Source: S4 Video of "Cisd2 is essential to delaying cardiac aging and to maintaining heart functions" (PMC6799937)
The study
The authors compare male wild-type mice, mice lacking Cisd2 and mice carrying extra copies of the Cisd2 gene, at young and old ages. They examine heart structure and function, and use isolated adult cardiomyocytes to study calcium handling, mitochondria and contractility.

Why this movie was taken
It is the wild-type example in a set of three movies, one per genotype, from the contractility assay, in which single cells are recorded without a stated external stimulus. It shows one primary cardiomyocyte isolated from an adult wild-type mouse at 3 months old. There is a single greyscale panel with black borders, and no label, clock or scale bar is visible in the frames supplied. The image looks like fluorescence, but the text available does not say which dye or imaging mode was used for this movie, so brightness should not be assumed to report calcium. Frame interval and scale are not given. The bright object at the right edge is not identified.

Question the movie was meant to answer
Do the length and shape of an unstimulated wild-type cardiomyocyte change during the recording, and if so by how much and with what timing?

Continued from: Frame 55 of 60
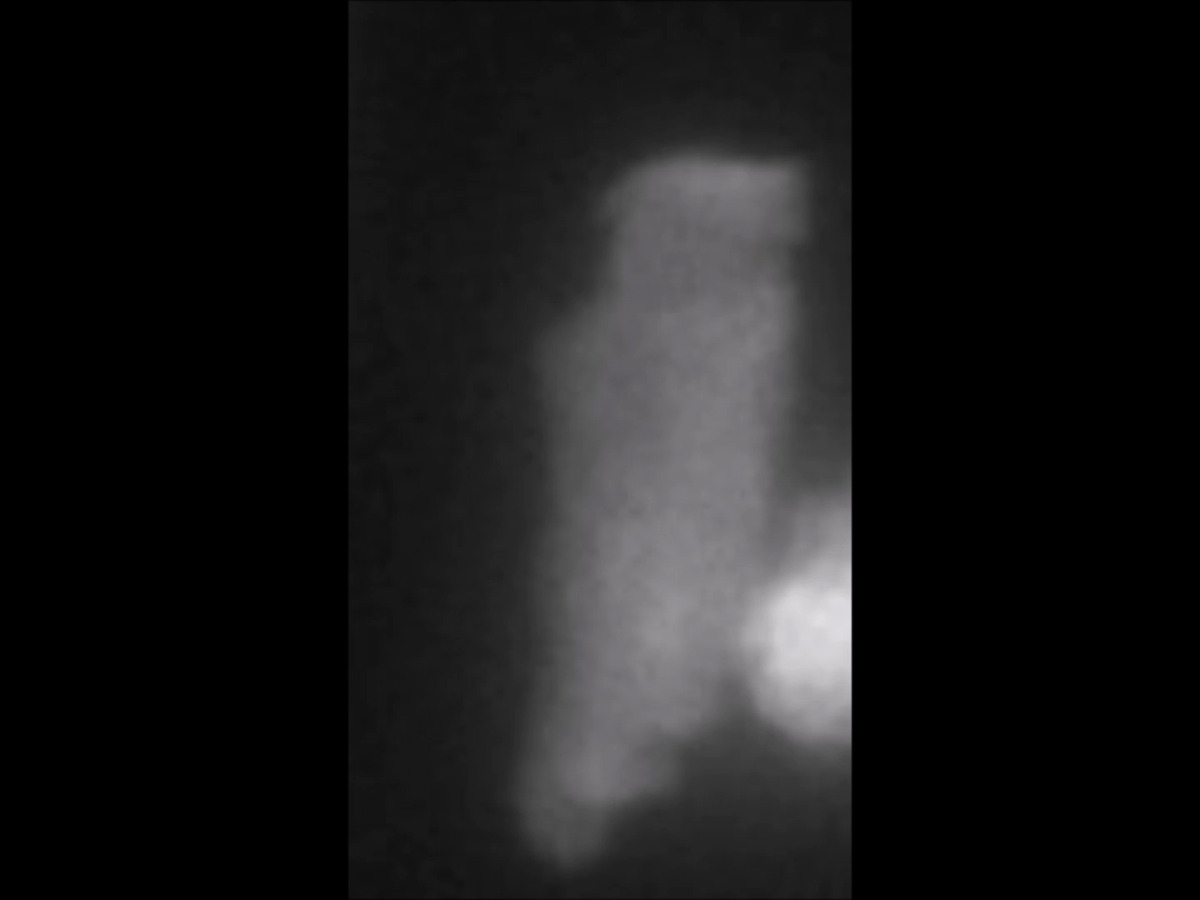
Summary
This isolated wild-type myocyte contracts repeatedly without stated pacing and also loses length between contractions. Five contractions are clear, with onsets between frames 1-4, 16-19, 25-28, 34-37 and 40-43. Each removes 5-8% of length and mostly thickens the body. A sixth, between frames 46 and 49, is at most partial: about 2% of length on the flank beside the object, while the outer flank stays shortened from frame 43 to 52 and relaxes only by frame 55. Sarcomeres presumably shorten as calcium frees actin for myosin, then relengthen as SERCA and the sodium-calcium exchanger clear it and titin recoils.

The relaxed cell shortens step by step: about 5% below its starting length at frame 25, 10% at frame 31, 12% at frame 40 and 14% at frame 55. More than half of that loss lies in the narrow segment beyond the shoulder. The body recovers almost fully until frame 31 and falls 6-9% short only by the end. A local, slow contracture of the free end may be developing, with incomplete body relaxation added later, though the cell remains rod-shaped.

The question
Yes: both length and shape change. Frames 1-4, 16-22, 25-28, 34-37 and 40-43 show shortening; 4-7, 22-25, 28-31, 37-40 and 52-55 show relengthening. Contractions take 5-8% of length on top of a net loss of about 14% by frame 55, when the body is about a tenth wider.

Timing is only partly answered. Each picture is held for three frames and nothing changes after frame 55, so the movie holds 19 distinct pictures. Gaps between clear onsets are 12-18, 6-12, 6-12 and 3-9 frames. They may be shrinking, but beats between pictures would be missed, and seconds, true peaks and speeds are unknown. The movies of the two other genotypes also hold pictures, one of them for six frames, so frame counts cannot be compared between cells. One cell cannot represent the genotype, and shape cannot reveal what triggers the contractions.

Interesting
1. The narrow segment ends almost 30% shorter, over a quarter wider and brighter per area, with its summed brightness roughly conserved. I am fairly confident this is real shortening, since simple tilt would not widen it. It may be a local contracture, perhaps from membrane damage during isolation. In cultured mouse myocytes, failure to return to the original form was used to separate hypercontracture from spontaneous contraction, and blebbistatin improved survival [PMC4760411]. Three-dimensional imaging with a membrane-leak dye would test it, with blebbistatin to ask whether myosin drives it.

2. Contraction sometimes begins at the opposite end. By frames 19 and 34 that tip pulls in and the lower body bulges, and one picture later the body near the shoulder shortens. A calcium wave from that end could do this, and a different wild-type cell in the same study shows calcium waves running along its length. Confidence is low to moderate, because two cases at this sampling could be separate events. Fast calcium and voltage imaging, with ryanodine receptor or L-type channel block, would separate waves from action potentials.

3. The outer flank usually shortens more, and late in the movie stays short while the other flank cycles. Uneven attachment or locally prolonged calcium could explain it. Confidence is moderate for the asymmetry and low for its cause. Reattaching cells and imaging calcium in each flank would test it.

